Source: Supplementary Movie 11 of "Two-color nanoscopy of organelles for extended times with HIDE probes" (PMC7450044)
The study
The authors develop small, cell-permeant dye probes (HIDE probes) that assemble inside organelle membranes, including a new dye, Yale595, and test them for filming two organelles at once in living cells by STED microscopy, in cell lines and in primary cells.

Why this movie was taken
It applies the two-colour probes to primary neurons, which are hard to transfect. Hippocampal neurons from newborn (P0 to P1) mice, at day 4 in culture, were labelled live at 37 °C; no genetic tag or drug treatment is described. Red is the plasma membrane (DiI-N3 + SiR-DBCO); green is mitochondria (RhoB-TCO + Yale595-Tz). Single merged panel, a small cropped field; exactly which region of the cell it shows is not stated. Images were Gaussian blurred. One frame every 2 s, 159 frames; the printed clock, read as min:s, runs from 00:00 to 05:16. Scale bar 0.5 µm.

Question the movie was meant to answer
How do the plasma membrane and mitochondria of a neuron move and lie relative to each other over minutes, and how does the signal in each colour behave during continuous imaging?

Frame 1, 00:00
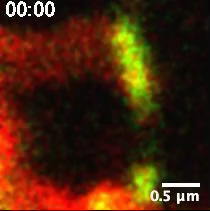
The neuron here is a young hippocampal cell, four days in culture, an age when such neurons are extending and sorting out axons and dendrites. DiI-N3/SiR-DBCO sits in the lipid of the plasma membrane, the surface that grows and remodels as processes extend. RhoB-TCO/Yale595 marks mitochondria, which supply ATP and buffer calcium; in neurons generally, motors carry some along microtubules while many stay anchored for minutes. The movie will test whether these compartments shift relative to each other, and whether both probes outlast repeated STED scanning.

At the start, one mitochondrion lies as a slender rod about 1.2 µm long and 0.3 to 0.4 µm wide, at the end of a broad, weakly labelled stretch of membrane. A shorter mitochondrial piece, about 0.5 µm long, lies roughly 0.8 µm beyond it, next to strongly labelled membrane. Inside that membrane, about 0.7 µm from the shorter piece and cut by the edge of the field, a further body is far stronger in the mitochondrial channel than equally labelled membrane elsewhere, so it is probably a third mitochondrion. Only faint signal spans the gap between the first two, so they could be two organelles or one that dips out of focus. Membrane signal borders a nearly unlabelled area on three sides, possibly a space between processes, though a cell interior is not excluded. Where both signals coincide on the rod, membrane probably lies above or below it, or some signal crosses between channels; overlap alone does not show contact. Motion cannot yet be judged.

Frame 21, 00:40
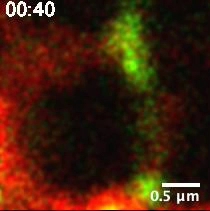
The longer mitochondrion shuttles along its own axis instead of travelling steadily. Its near end edges toward the shorter piece by 00:04, draws back by 00:10, advances by 00:14, draws back by 00:20 and advances farthest by 00:26, then retreats about 0.45 µm in 4 s and creeps slightly farther back by 00:40. Its fastest swings, about 0.1 µm/s, are slower than the mean of sustained runs in young hippocampal neurites, 0.4 to 0.5 µm/s (PMC5400476). The shorter piece and the strongly labelled membrane beside it shift far less, so stage drift cannot explain these swings. Opposing kinesin and dynein pulls, or a tether that recoils, probably drive them; tugging on the process itself is also possible. The two pieces moving independently favours separate organelles, although a thin link remains possible.

The weakly labelled membrane spreads part of the way into the open area by 00:12 and draws back by about 00:36. Membrane signal over the rod falls most sharply between 00:24 and 00:30, during the rod's last retreat, while the neighbouring sheet keeps nearly its starting signal by 00:40. Rod and overlying membrane therefore probably slid apart, or one left focus, which fits better than bleaching. From about 00:10 to 00:32 a thin strand of membrane reaches away on the rod's other side, perhaps a filopodium. A faint membrane strip also appears between the two mitochondria from about 00:24 and bows away from the open area by 00:36.

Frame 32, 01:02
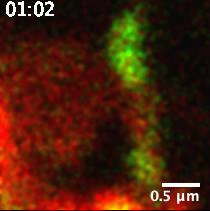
The neuronal membrane spreads as a thin sheet across most of the unlabelled area. Its edge starts advancing at about 00:44 and covers roughly 1 µm by 01:02, leaving only a small gap beside the shorter mitochondrion. That steady, one-sided advance favours an open space between processes over a cell interior, and its speed (about 3 µm/min) fits actin-driven protrusion of a lamellipodium or veil. The opposite edge withdraws slightly, so the sheet may partly be shifting or coming into focus as well.

The membrane strip between the two mitochondria becomes clearer and shifts about 0.25 µm toward the advancing sheet, so both organelles probably lie along one thin process. The longer mitochondrion now swings only about 0.2 µm. The shorter one, nearly still until about 00:50, moves about 0.4 µm toward it, away from the strongly labelled membrane. Motor transport or deformation of the process could do this. Mitochondrial signal holds up well.

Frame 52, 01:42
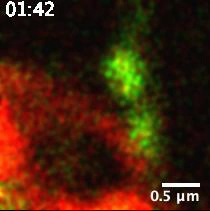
The two mitochondria close in on each other along the process, narrowing their gap from about 0.8 to 0.15 µm. The shorter one moves first, about 0.25 µm by 01:08, pauses, then advances again after 01:28. The longer one creeps toward it after 01:08 and shortens from about 1 to 0.65 µm, mostly because its far end draws in. It leaves a faint mitochondrial tail, so it may be tilting or partly out of focus as well as contracting. Motor transport or shortening of the process could bring them together; fusion is not shown.

The membrane sheet does not hold its advance. The gap reopens by 01:22, and the outer edge then withdraws from the longer mitochondrion, leaving a narrower band that curves to the shorter one. Stronger membrane signal beside the shorter mitochondrion suggests folded or edge-on membrane. A retracting veil fits this reversal, though refocusing remains possible. Mitochondrial signal still persists.

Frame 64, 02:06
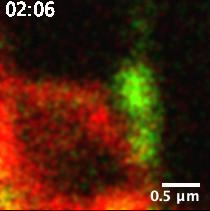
The two mitochondria move one after the other until only a continuous stretch of mitochondrial signal separates them. The shorter one slips back 0.1 to 0.15 µm toward the strongly labelled membrane by about 01:48, then holds its place. The longer one wavers until about 01:54, then closes in on it, moving roughly 0.2 µm in 12 s and turning to line up with the process. That speed, about 1 µm/min, is slow for a sustained motor run, so intermittent pulling or deformation of the process is more likely. By 02:06 the ends abut or overlap, but end-to-end contact in one blurred frame does not establish fusion, which would require shared membranes or contents.

The membrane sheet stops withdrawing beside the longer mitochondrion and spreads again. There its outer edge advances about 0.3 µm between 01:44 and 02:06, strengthens from about 01:58 and encroaches on the dark gap, even as the edge farther away pulls back by 0.15 to 0.2 µm. Bleaching cannot explain this regained signal; a veil re-spreading or folding could, as could membrane returning to focus.

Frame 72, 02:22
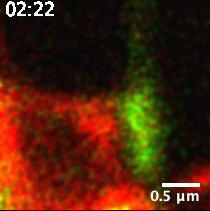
The two mitochondria now behave as one rod. The dim waist between them fills in as the longer one keeps pressing toward the shorter, moving its far end about 0.3 µm while the shorter one's outer end shifts less than 0.2 µm. The joint outline therefore compacts from about 1.3 to 1.1 µm. Overlap, tight abutment or fusion could all produce this; whether they later part will be informative, though separation alone could not rule out brief fusion.

The membrane sheet's outer edge withdraws about 0.2 µm in the same direction, while the strongly labelled membrane beyond the shorter mitochondrion does not recede with it. This argues against simple drift and favours shared tension in the process over motors alone. Meanwhile the dark gap largely fills with weak membrane signal by 02:14, and the bright patch beside the rod broadens, as a veil spreading and folding would probably do. From 02:16, another strongly labelled membrane enters on the rod's opposite side, perhaps a neighbouring process or protrusion.

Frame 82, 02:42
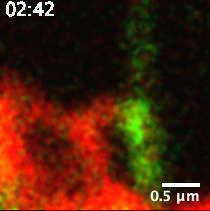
The membrane sheet draws into a band between two places where it stays joined: the broad, strongly labelled membrane on one side and the mitochondrion-bearing process on the other. Its nearly straight outer edge sags inward about 0.2 to 0.25 µm by 02:42, as an edge under tension would between two anchored ends. The bright patch stretches into a strip that slides off the rod and joins the strongly labelled membrane beyond it. From about 02:32 a dark slit opens along the shorter mitochondrion's half and widens to about 0.25 µm, while a bridge near the longer one's far end persists. Actomyosin retraction of a thin veil would probably do this, though membrane leaving focus could also open the slit.

The joined mitochondria do not part, shifting only about 0.1 to 0.15 µm together. The shorter half dims while the longer stays bright, so tilt or focus is likelier than uniform bleaching; fusion remains undecided. The membrane that entered opposite largely withdraws from view.

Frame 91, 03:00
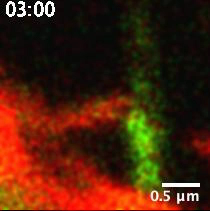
The veil opens into a window, leaving a membrane bridge between the broad, strongly labelled membrane and the mitochondrion-bearing process. The dark slit widens from about 0.25 to 0.75 µm by 03:00, mostly away from the mitochondria, while the bright strip bordering it slides back, fades and merges into the membrane below. The bridge persists as a cord about 0.3 µm wide, and its sagging outer edge straightens. Retraction of a thin sheet under actomyosin or membrane tension would probably do this; the gap's steady, one-sided growth makes focus loss alone less likely.

The joined mitochondria slip about 0.15 to 0.2 µm toward the strongly labelled membrane, mostly between 02:44 and 02:52, then pause. The bridge's attachment does not follow them, so it is probably anchored to the process surface, with the organelles sliding beneath it. The shorter half regains its signal, supporting tilt or focus rather than bleaching as the cause of its dimming. The mitochondria still do not part, so fusion remains undecided.

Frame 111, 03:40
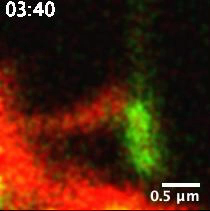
The joined mitochondria pull back from the strongly labelled membrane while remaining one rod. They look stretched to about 1.2 µm until 03:20, then compact to about 1 µm by 03:28. Their near end withdraws, leaving a gap of roughly 0.3 µm by 03:40, while that membrane stays nearly in place. Traction by motors or recoil of the process could do this. The earlier waist is now indistinct, which fits continued attachment or fusion but does not prove either.

A small body carrying mitochondrial signal appears farther along the process at 03:10 and stays about 0.5 µm from the rod until 03:16. Within 2 s it then appears about 0.3 µm farther away, and it is gone from view by 03:22. If this is one body, that hop (about 0.13 µm/s) is slower than the sustained mitochondrial runs cited earlier but compatible with a brief one. Its membrane-channel signal is no more than the mitochondria themselves show. It may be a small mitochondrion or another vesicle, or two bodies seen in turn; shedding from the rod was not seen.

The window keeps growing until about 03:30, to roughly one and a half times its area at 03:00, and by 03:40 begins to shrink from the side away from the rod, so retraction gives way to renewed spreading or folding. The bridge persists, and its attachment shifts about 0.1 µm along with the rod's far end, weakening the earlier case for organelles sliding independently beneath it. The membrane on the rod's opposite side, whose tip was back in view at 03:00, withdraws again by about 03:12.

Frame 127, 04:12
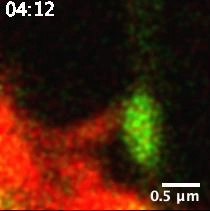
The broad neuronal membrane refills most of the window within about 15 s. Membrane spreads in from the side away from the mitochondria, cutting the window's area by more than half between 03:40 and 03:54; afterwards a dark gap persists beside the rod, roughly 0.4 µm wide at 04:12. Renewed actin-driven spreading could web the corner, as could slack folding as the bridge draws inward; membrane returning to focus is also possible. The bridge's outer edge meanwhile sags about 0.2 µm into a concave arc, which fits a tensed edge between anchors. Farther from the rod, a weakly labelled flap climbs about 0.5 µm along the broad membrane's outer margin by 03:52 and is gone again by 04:08, so this margin is ruffling rather than only retracting.

The bridge's attachment slides about 0.2 µm toward the strongly labelled membrane by 03:54. The rod does not follow steadily: its near end jerks back about 0.1 µm at 03:46, returns by 03:56 and withdraws again by 04:02, reviving the case for partly independent movement. The rod looks compact at 04:02 and regains nearly 1 µm by 04:06, so tilt or focus is likelier than growth. Its near end now lies roughly 0.45 µm from that membrane, and the joined mitochondria still do not part.

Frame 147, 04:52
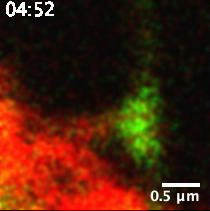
The broad neuronal membrane keeps filling the corner under the bridge. The dark gap beside the rod fluctuates until about 04:32. Strongly labelled membrane then advances roughly 0.3 µm toward the bridge and by 04:52 merges with its base, leaving only a narrow gap beside the rod. Meanwhile the bridge dims by about a third and its arched outer edge flattens, while its attachment stays within about 0.05 µm of its place. Bridge membrane is probably slackening, and some may be passing into the broad region, perhaps with renewed actin-driven spreading; bleaching alone cannot explain local brightening, but refocusing could contribute.

The joined mitochondria creep about 0.1 µm away from the strongly labelled membrane without parting, and become slightly shorter and wider. From about 04:38 the rod gradually bows toward the bridge's attachment, by nearly 0.1 µm at 04:52. A deflection that builds over many frames is unlikely to be noise alone; a sideways pull on the process could cause it, as could a change of tilt. Its outline looks more ragged, yet both probes still resolve their compartments.

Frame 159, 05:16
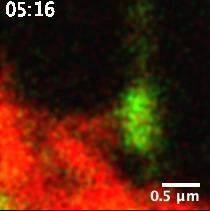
The broad neuronal membrane gathers into a ridge beneath the bridge instead of absorbing it. Strong signal recedes slightly from the bridge by 05:04, then concentrates into an oblique band by 05:08 that ends 0.1 to 0.2 µm nearer the rod. Weak membrane bordering the bridge fluctuates and covers more of the corner at 05:16, leaving a small dark gap beside the rod's near end. Folding or local ruffling could do this, as could refocusing. The bridge still reaches the process and regains some signal, so if it was being drawn in, that did not run to completion.

The joined mitochondria straighten by 04:58, ending the bow within 6 s, as release of a sideways pull or a change of tilt would. By 05:16 their near end lies only about 0.05 µm farther from the strongly labelled membrane and the far end barely moves, so the rod is now nearly stationary.

They have stayed together for nearly three minutes, favouring stable attachment or fusion without deciding between them. Both probes still resolve membrane remodelling around a largely confined mitochondrion, although this merged view cannot quantify bleaching.

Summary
A young neuron continuously remodels its surface while motors, anchors and tension in the process probably set where mitochondria sit. At 00:00 two mitochondrial pieces lay about 0.8 µm apart along what is probably one thin process. The longer shuttled along its axis by up to 0.45 µm, then from about 00:50 the two converged, abutting or overlapping by 02:06 and behaving as one rod from 02:22. They never visibly parted, and the rod moved only a few tenths of a micrometre afterwards.

The plasma membrane changed more. A thin sheet advanced about 1 µm from 00:44 to 01:02, at a speed compatible with actin-driven protrusion, partly withdrew by 01:42, and spread again to close the open area by 02:14. From 02:32 a dark window opened in it, growing until about 03:30 and leaving a bridge to the process. Membrane refilled most of the window between 03:40 and 03:54, and by 05:16 it had gathered into a ridge. Veil spreading, retraction and folding would probably do this, though neither actin nor focal depth was measured. Young hippocampal neurons are known to send actin waves along their neurites (PMC5372798); this field is too small to tell whether the veil belonged to one.

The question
The movie answers this partly. The two compartments move largely independently: membrane swept past a rod that moved little (02:42, 03:54, 05:16), whereas the mitochondria had shuttled and converged earlier (00:00 to 02:22). Occasional shared shifts suggest mechanical coupling. The membrane bridge ends beside the rod, but overlapping or adjacent signals in a single blurred plane do not show contact. On the rod, the membrane channel later simply follows the mitochondrial signal in a fixed proportion, as signal crossing between channels would.

Both signals remain usable through 159 frames; structures in each are still resolved at 05:16. Membrane signal over the original rod fell early, mostly at 00:24 to 00:30, while the neighbouring sheet held, so movement or focus explains this better than bleaching. Mitochondrial signal also dimmed locally and recovered. The merged, partly saturated display cannot quantify bleaching, and one field cannot establish generality or absence of phototoxicity.

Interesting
The two pieces join and compact. Their lengths total about 1.6 µm at 00:00, yet the joint rod is about 0.9 µm at 05:16. This could mean overlap, tilt, fusion with rounding, or light-induced stress. I am confident of the joining, unsure of the cause. Photoactivating a matrix protein in one piece, with 3D imaging and lower-dose controls, would test these; lack of exchange would not exclude coupling, since adjoining mitochondria can share electrical changes without mixing matrix proteins (PMC3981180).

The membrane opens a window but keeps a bridge to the process (03:00 to 05:16). The bridge could be a tensed veil remnant that anchors a neurite, or a fold. I am moderately confident that it is structural. Volume imaging with an actin label, then myosin II inhibition or laser cutting, would test tension.

Faint mitochondrial signal persists along the process beyond the rod. A small body appears there at 03:10, hops about 0.3 µm farther away between 03:16 and 03:18, and is gone by 03:22. This could be an out-of-focus mitochondrion, a small mitochondrion or vesicle, or stray dye. My confidence is low. A second mitochondrial marker, a microtubule label and faster 3D imaging would help.

